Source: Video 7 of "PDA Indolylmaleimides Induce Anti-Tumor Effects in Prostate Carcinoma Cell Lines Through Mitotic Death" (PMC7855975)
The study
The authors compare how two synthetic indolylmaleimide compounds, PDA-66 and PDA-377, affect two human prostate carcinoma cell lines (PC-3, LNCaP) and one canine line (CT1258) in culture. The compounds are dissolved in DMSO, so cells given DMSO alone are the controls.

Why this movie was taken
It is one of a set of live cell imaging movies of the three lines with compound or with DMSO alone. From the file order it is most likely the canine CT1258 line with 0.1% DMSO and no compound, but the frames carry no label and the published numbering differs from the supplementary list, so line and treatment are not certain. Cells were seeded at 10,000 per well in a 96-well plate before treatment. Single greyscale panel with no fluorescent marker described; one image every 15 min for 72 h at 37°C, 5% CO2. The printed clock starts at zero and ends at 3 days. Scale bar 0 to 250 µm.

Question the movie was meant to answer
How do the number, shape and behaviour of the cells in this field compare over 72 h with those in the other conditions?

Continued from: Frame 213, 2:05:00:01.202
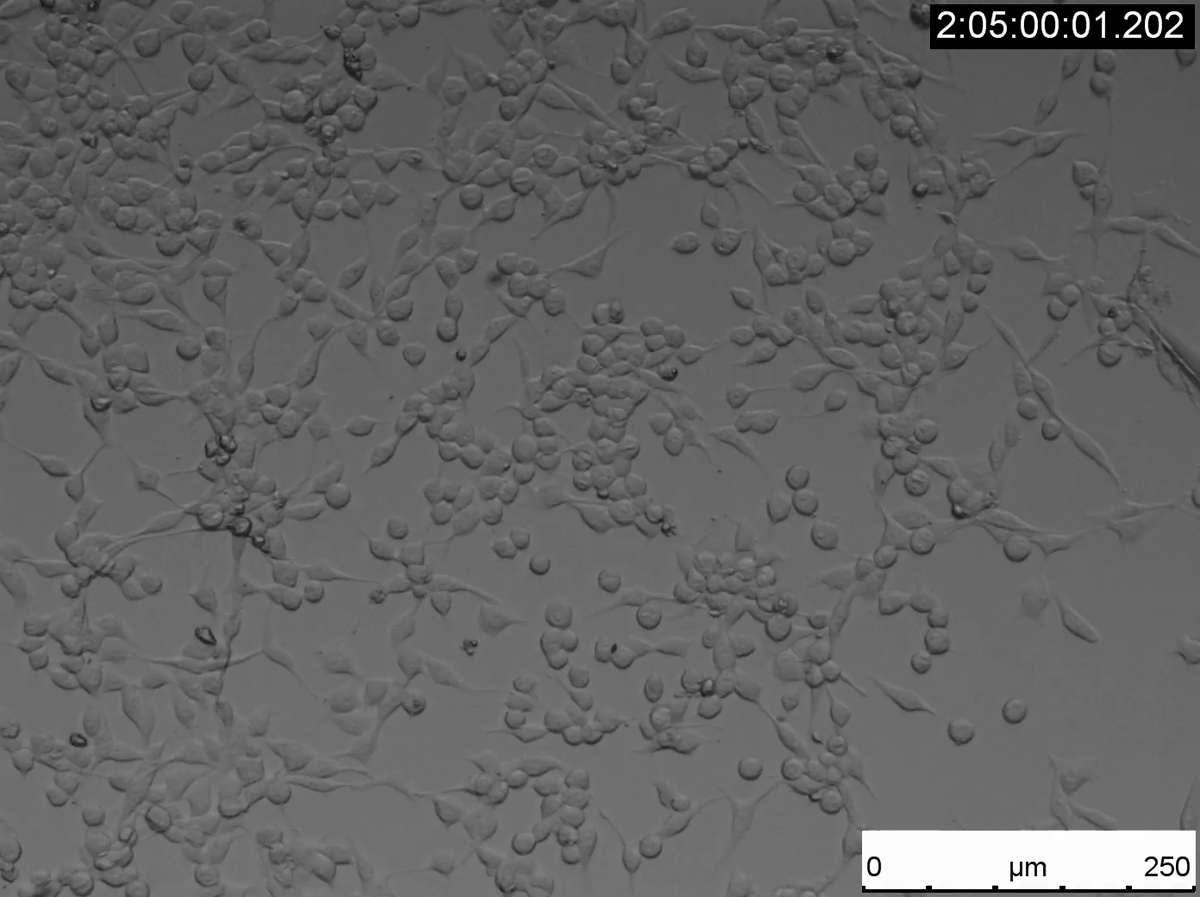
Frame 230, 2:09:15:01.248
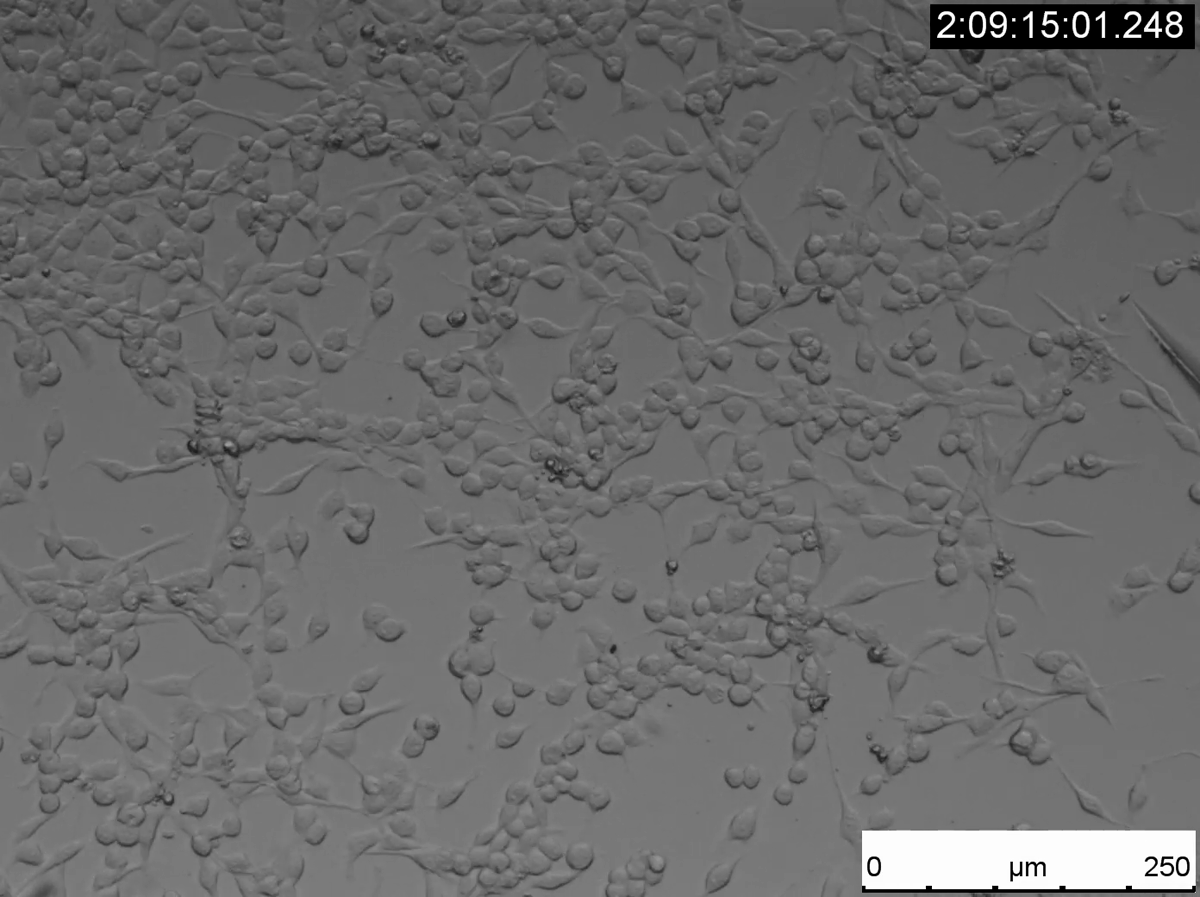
The population is still crowding, but adhesion hasn't locked its aggregates together. The dense central island loosened from about 05:45 to 07:00, and its cells had joined strands by 08:30. This corrects my suggestion that contacts were outpacing breakage: the island was temporary. Crawling traction probably exceeds cell-cell adhesion, while crowding quickly supplies new partners, so a new dense cluster has formed below it.

Division continues. At lower right, a lone sphere at 05:00 became a touching pair by 05:30. The upper field is fuller and fewer gaps remain, though migration may contribute.

Deaths cluster toward the right and lower right. In the strand there, a knobbly mass at 05:45 tightened into a small dense body by 07:45, consistent with apoptotic blebbing and condensation, then moved slowly with its neighbours. At least two more knobbly masses appear between about 05:30 and 06:45, one further down the strand and one toward the scratch, and both persist for hours. A body at the old island's edge stayed nearby as living cells left, and now sits on a thin process. The field still holds about a tenth more cells than at 05:00, so growth still exceeds loss.

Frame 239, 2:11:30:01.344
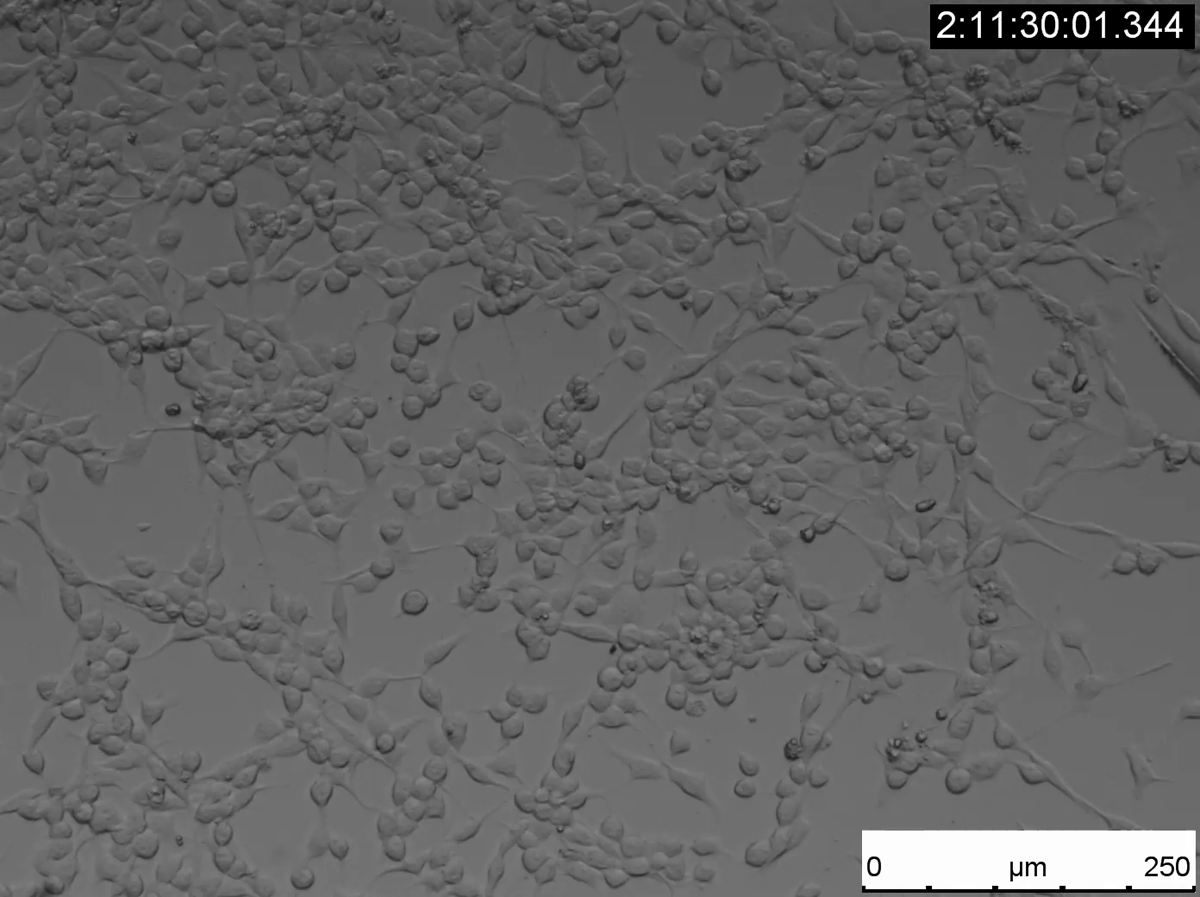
The population is crowded and still rearranging, with aggregation and traction competing. Below the centre, the new cluster compacted into a tight island by about 10:30-10:45, then began to spread at its edges by 11:30. A stretched cell joined it to the row above from 10:30 to 11:00, but that link has since gone. At left, the long strand has withdrawn from the centre and its cells have gathered at the junction. Elsewhere, a diagonal file has formed above the centre. Reversible cell-cell adhesion under actomyosin tension would explain all of these changes.

A knobbly cell above the island looks more compact and dense by 10:00, consistent with apoptotic condensation. The body then stays beside a tailed living cell, probably attached to it. Smooth dark ovals nearby persist for at least 45 min; they are probably dead cells, although their origin is unclear.

A large isolated sphere left of the island may be mitotic but remains undivided. Cell number has not changed clearly, so continued growth cannot be judged from this interval alone.

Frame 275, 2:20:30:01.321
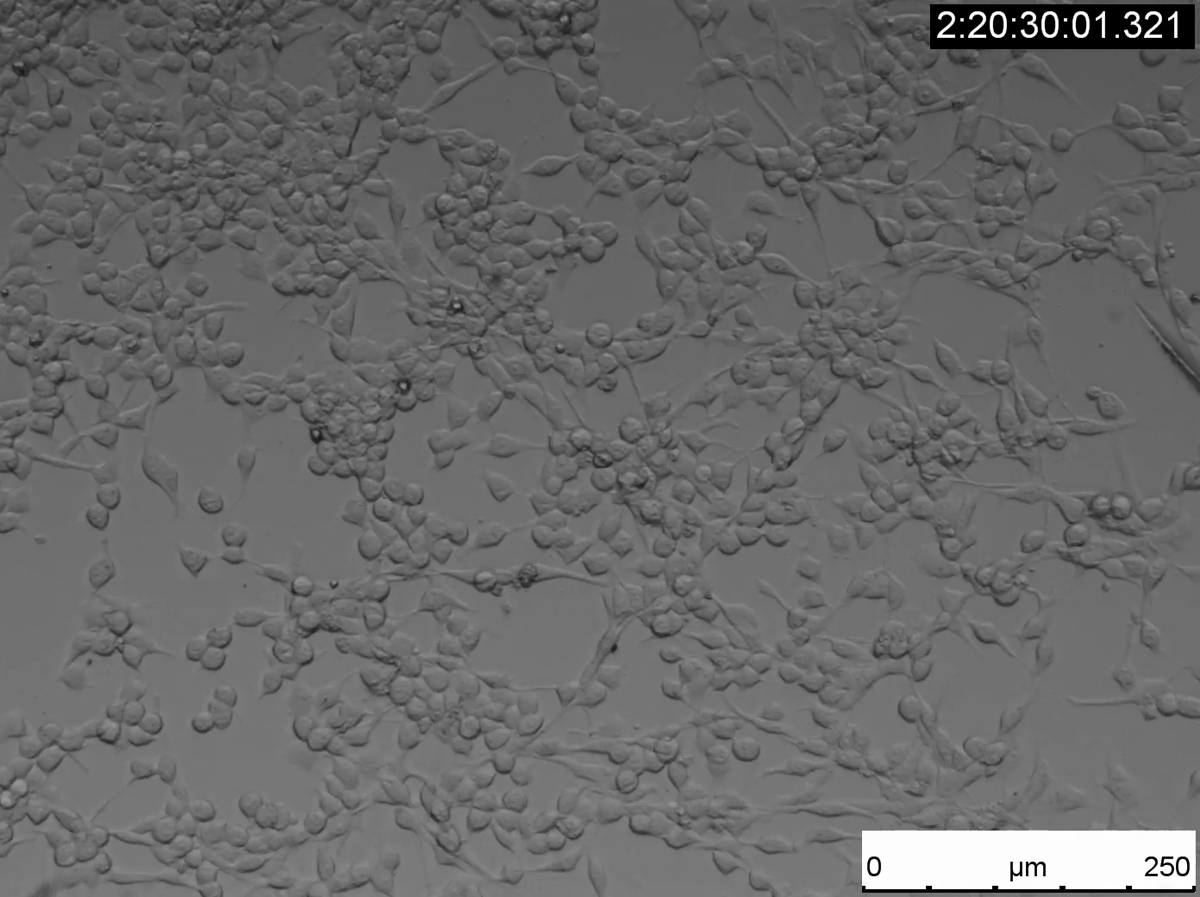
The population is gathering into longer-lived aggregates, although individual contacts still turn over. The tight island below the centre has dispersed by 13:00-14:30, but an aggregate nearer the centre, present by 14:30, remains recognisable at 20:30. At left, another compacts by 16:00-17:30 and then shifts toward the centre. These outlast earlier islands, so cell-cell adhesion may be resisting traction better at this density, or new arrivals may be replacing departing cells; the intervals here are too wide to tell.

Between aggregates, stretched cells form a bridge that is repeatedly rebuilt. A knobbly dark body appears on it by 19:00 and remains at 20:30, moving little, probably an apoptotic cell held by living neighbours. Dense bodies elsewhere have moved or disappeared, with no clear net increase, so rising death is not evident.

Small round pairs persist, so division probably continues, but the large sphere's fate is unresolved. Cell number is at most modestly higher, since clustering makes growth hard to judge.

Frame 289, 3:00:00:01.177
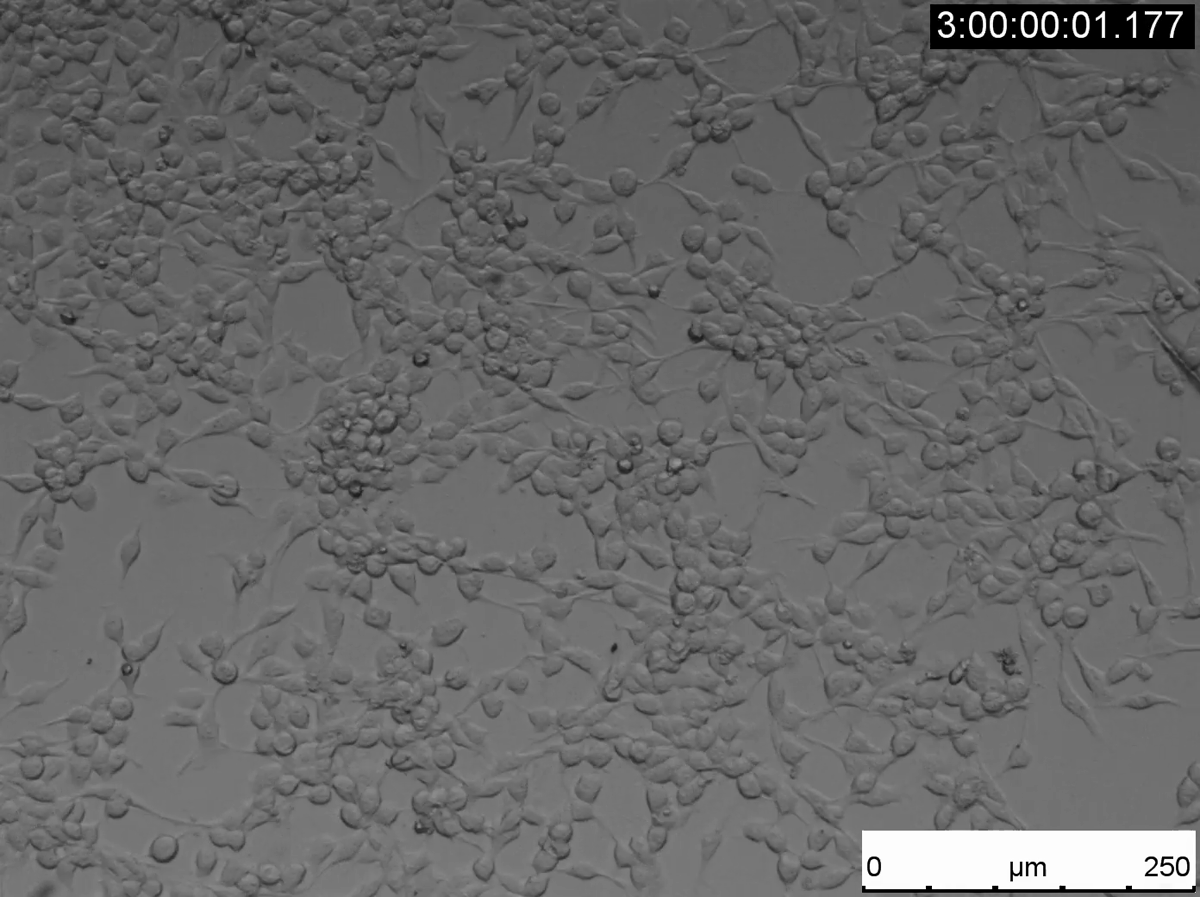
The population ends the recording crowded, motile and still forming an open network, with one aggregate lasting longer than earlier islands. The left aggregate stays recognisable throughout and compacts into a rounded mound, as if cell-cell adhesion and cortical tension now outcompete substrate traction there. The central one has loosened into strands, so this stability is local. Below them, the stretched bridge persists as its cells change, probably maintained by new arrivals.

Isolated deaths continue. The knobbly body I described on the bridge is gone from it by 21:00, only 30 min later, so it probably came loose or was pulled into a neighbouring group; I can't tell which. At lower right, an elongated dark body appears by 21:30 and stays near its site, and a fragmented mass lies beside it by 23:30, probably apoptotic.

Large spheres suggest continuing mitosis, but I have not followed a division here. Over 72 h, sparse cells have become a crowded network, with roughly seven times as many cells and limited visible loss. That fits a solvent control, but confirming the treatment and any compound effect requires the other movies.

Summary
These adherent carcinoma cells grow by repeated mitosis while crawling and making reversible contacts. At 0 h they were sparse, mostly spread or spindle-shaped. From about 2 h many were compact yet motile, so weak spreading did not mean damage. Divisions could be followed directly: one spread cell rounded by 05:00, was a joined pair by 05:30 and had flattened by 06:00, though another stayed round for about 1.5 h before splitting at 29:45. Rounding probably gives the spindle room, and the daughters then rebuild adhesions.

Automated counts rise from about 100 cells at 2:30 to 150 at 12:30, 255 at 29:45, 555 at 53:00 and 700 at 72:00. Apparent doubling takes about 20 h over the first two days and slows on the third, although crowding also causes undercounting. Local division contributed; migration into the field may have too. Most islands dispersed within hours, probably because actomyosin traction overcame cell-cell adhesion. By 72 h a crowded open network had formed, with one compact mound lasting longer. Isolated cells blebbed and condensed, consistent with apoptosis, from 19:30 on, with several around 46 and 54 h, but visible loss stayed well below growth. The last division followed here was at about 53.5 h; later large spheres only suggest mitosis.

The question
This movie answers it partly, because it shows one condition. Number rose roughly sevenfold. Shape stayed mixed, with compact cells, mitotic spheres, spindles and long processes, and no widespread blebbing or detachment. Cells crawled, divided (05:00-06:00; 29:45) and ended in a network (72:00). In two other movies of the set with cells similar at the start (Videos 8 and 9, also unlabelled), counts stayed near 100 for 72 h, and the field ended with swollen round cells and clumps of dark debris. The contrast fits growth in DMSO here and a strongly active compound dose there. CT1258 in DMSO was the fastest-growing of four prostate carcinoma lines in related work (PMC6888667), which also fits. Line and treatment remain unconfirmed, and a weak or inactive dose could look like this movie.

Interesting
Cell aggregates may become stable with density. Earlier islands dispersed, but the left one compacted into a mound by 72 h. Adhesion, perhaps cadherin-based, may finally outcompete traction. The mound's persistence is clear; its cause is a guess. Varying seeding density, blocking cadherin or inhibiting myosin II would test it.

Living cells seem to carry dead ones. Dense bodies moved 65-120 µm, one beside a single tailed cell for over 3 h, while a fixed speck stayed put. Carriage is fairly likely; engulfment is open. Confocal imaging with annexin V, a membrane dye and a pH-sensitive engulfment reporter would separate attachment from uptake.

Cells probably clear residue from the substrate. Four faint patches present since 0 h stayed in place for 15-34 h, then disappeared as a cell crossed them (about 16, 19, 30 and 35 h). One cell left with a matching crescent on it. Another patch survived a first contact at about 15-17 h, so clearance is not automatic. Clearance by contact is fairly likely; whether the material sticks to the surface or is ingested is open. Labelled membrane remnants or matrix, with and without cells, would test this.

